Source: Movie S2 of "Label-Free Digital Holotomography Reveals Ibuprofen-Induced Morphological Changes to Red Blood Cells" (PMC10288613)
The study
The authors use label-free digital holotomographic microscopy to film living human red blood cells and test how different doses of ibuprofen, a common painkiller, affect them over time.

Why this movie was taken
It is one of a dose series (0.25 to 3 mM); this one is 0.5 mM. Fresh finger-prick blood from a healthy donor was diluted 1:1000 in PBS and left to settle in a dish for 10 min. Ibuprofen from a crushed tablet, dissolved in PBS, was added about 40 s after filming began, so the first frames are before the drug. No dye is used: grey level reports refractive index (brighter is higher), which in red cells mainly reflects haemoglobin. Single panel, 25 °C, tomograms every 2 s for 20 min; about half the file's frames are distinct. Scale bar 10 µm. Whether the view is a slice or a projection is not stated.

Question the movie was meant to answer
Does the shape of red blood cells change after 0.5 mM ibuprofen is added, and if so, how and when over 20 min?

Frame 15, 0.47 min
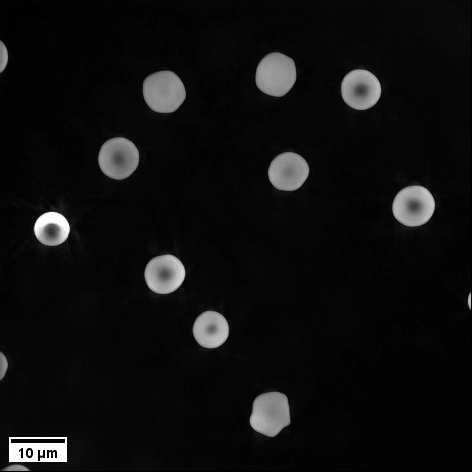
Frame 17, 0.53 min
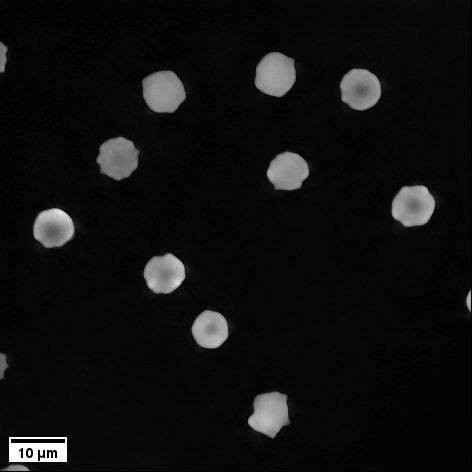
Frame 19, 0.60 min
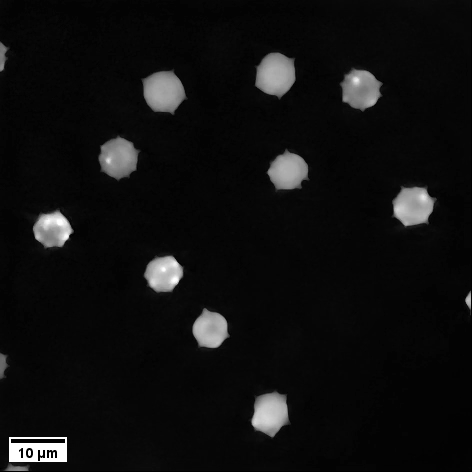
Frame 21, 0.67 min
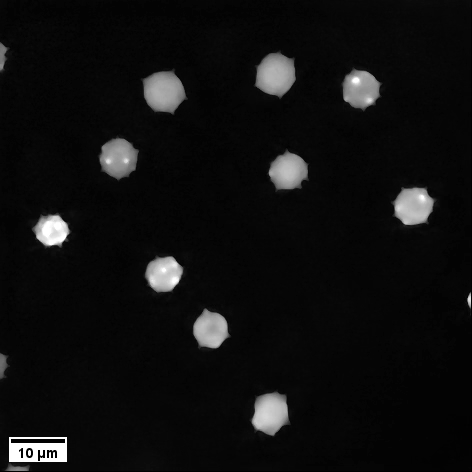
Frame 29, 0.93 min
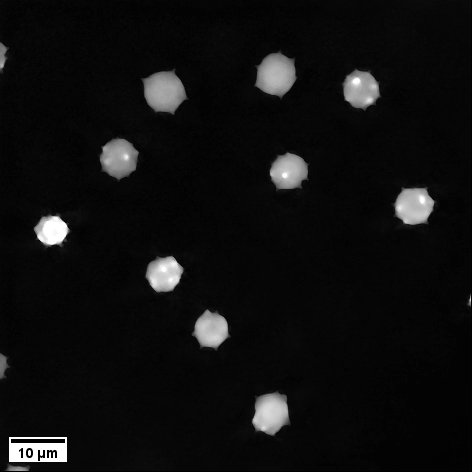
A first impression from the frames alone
Crenation and recovery order look mirrored: slow to crenate recovers first, quick to crenate recovers last. Frames: at 0.53 min the cell above the cup already has a fully scalloped rim and no dimple. It still has two face spicules at 7.40 min and keeps one to the end. The smallest cell still shows a dimple at 0.60–0.67 min, crenates last and is back to a disc by 3.27 min. The other bright discs fall between, at about 4–6 min. Inference: this is what one shared stimulus that rises and falls would give if each cell had its own threshold. Cell-by-cell differences in drug uptake speed alone would more simply make slow cells slow both ways. The ranking is visual and strongest at its two extremes.

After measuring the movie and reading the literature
Red cells quick to spike recover last
After low-dose ibuprofen, 8 of the 10 red blood cells that turned spiky sooner stayed spiky for 19 minutes or more, while all 10 that turned spiky later smoothed out within 11 minutes (two films, 20 cells).

The deciding tests, repeat dosing and slow ramps of drug on the same cells, cannot be run on these films, so the cause is untested. What is seen is an ordering.

Ibuprofen at low dose makes red cells spiky within seconds, and most smooth out over minutes. The first reader thought the two orders were mirrored. For the rim they are. At 0.5 mM, 4 of the 5 cells that roughened earlier stayed rough for 19 min or more, while 5 of the 5 later cells were back by 5.0 min. At 0.25 mM, 4 of 5 earlier cells never returned and 5 of 5 later cells did, by 10.8 min. Onset against roughness left gives rho -0.90 and -0.84. The dim cell above the cup is early and persistent, and the smallest cell is last on and first off; but two more cells also stay spiky, one misshapen before the drug. Two high-dose movies have no recovery to rank.

The weak point is timing: onsets span 4-6 s with frames 4 s apart, so the order is interpolated. Half-peak scoring favours early onset in cells with small peaks. A fixed rise shrinks the relation to -0.67 and -0.77; pooled it is -0.72 (p 0.0009). In dimpled discs alone it is significant only when pooled (-0.62, p about 0.03). Several onset-recovery scorings at 0.25 mM are not significant. Dimple loss and return show no mirror, so the claim belongs to spicules.

Slow uptake alone predicts the wrong sign. A shared stimulus that rises fast and decays slowly, met by cells with different thresholds, gives the right one; I put it at about 50%. One cell illustrates it, the bright cup, which passes through a disc before crenating late and returning early. Against a simple version, the lower dose recovered more slowly. A cell that binds more drug would also start early and end late. At 0.5 mM position does not explain onset, but at 0.25 mM a gradient is less clearly absent. Dish contact could add to the differences, since glass crenates cells.

The source paper, the nearest one opened, calls the effect transient and shows unequal recovery in Fig. 4, with all cells already spiky by 1 min. Fig. 5 follows single cells and Fig. S4 field means. Eight searches found no paper linking onset to recovery. What is left as new is that inverse link, in 20 cells and two films. The shape scale behind it is well known.

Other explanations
1. Different effective dose per cell (local exposure or drug bound per membrane): also gives early start and late recovery, so the mirror alone cannot exclude it. For: drug was drop-cast. Against: at 0.5 mM no position gradient (plane R2 0.02, p 0.93) or neighbour clustering (p 0.95); early cells do not shrink more (0.14). At 0.25 mM a gradient is less clearly absent (R2 0.42, p 0.15; x vs onset 0.60, p 0.07). About 25%, mainly as unequal binding.
2. Contact with the dish: adherent, flattened cells crenate readily and keep pinned spicules. For: J, A and B are polygonal before the drug; the supplement shows glass contact alone crenates cells. Against: the pattern survives in dimpled discs, but only pooled (-0.62, p about 0.03). About 15%; it may also be a source of the differences in the preferred reading.
3. Scoring artefact (cell-specific threshold, brightness, saturation, shared denominator, 4 s frames): weakened, not removed, by fixed-rise and adaptive scoring. About 10%.
4. Uptake speed alone, slow cells slow both ways: predicts a positive correlation; the sign is negative in both movies.

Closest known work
Nearest: PMC10288613 (source, opened): same cells, reversible spiking at low dose, unequal recovery visible in Fig. 4. New here: the inverse link between onset order and persistence, 20 cells.
PMC6474605 (opened, keyword passages): cup-disc-spiky scale driven reversibly by anionic amphipaths, high pH or nearby glass; supplies the scale used here. It models shapes; the passages read give no timing order among cells.
PMC11854928 (opened, keyword passages): saponin causes concentration-dependent spiky and cup shapes; no per-cell onset or recovery ranking in the passages read.
PMC11545479 (not opened; title and opening only): pH shifts turn discs spiky.
Eight searches returned no paper linking a cell's crenation onset to its recovery. They cover titles and abstracts of open papers only; the older shape-change literature is poorly covered.

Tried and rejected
Dimple depth as the marker: no mirror in either movie. Area half-loss: same sign, not significant. Baseline dimple, brightness, area, roughness or position as the whole explanation: at 0.5 mM none significant, partial correlations -0.87 to -0.93; at 0.25 mM starting area takes part of it (partial -0.57). Peak roughness as the cause of slow recovery: opposite sign at 0.5 mM (-0.72). Shrinkage as severity: opposite sign at 0.25 mM (-0.66, p 0.046). Face spicules were viewed, not counted cell by cell.

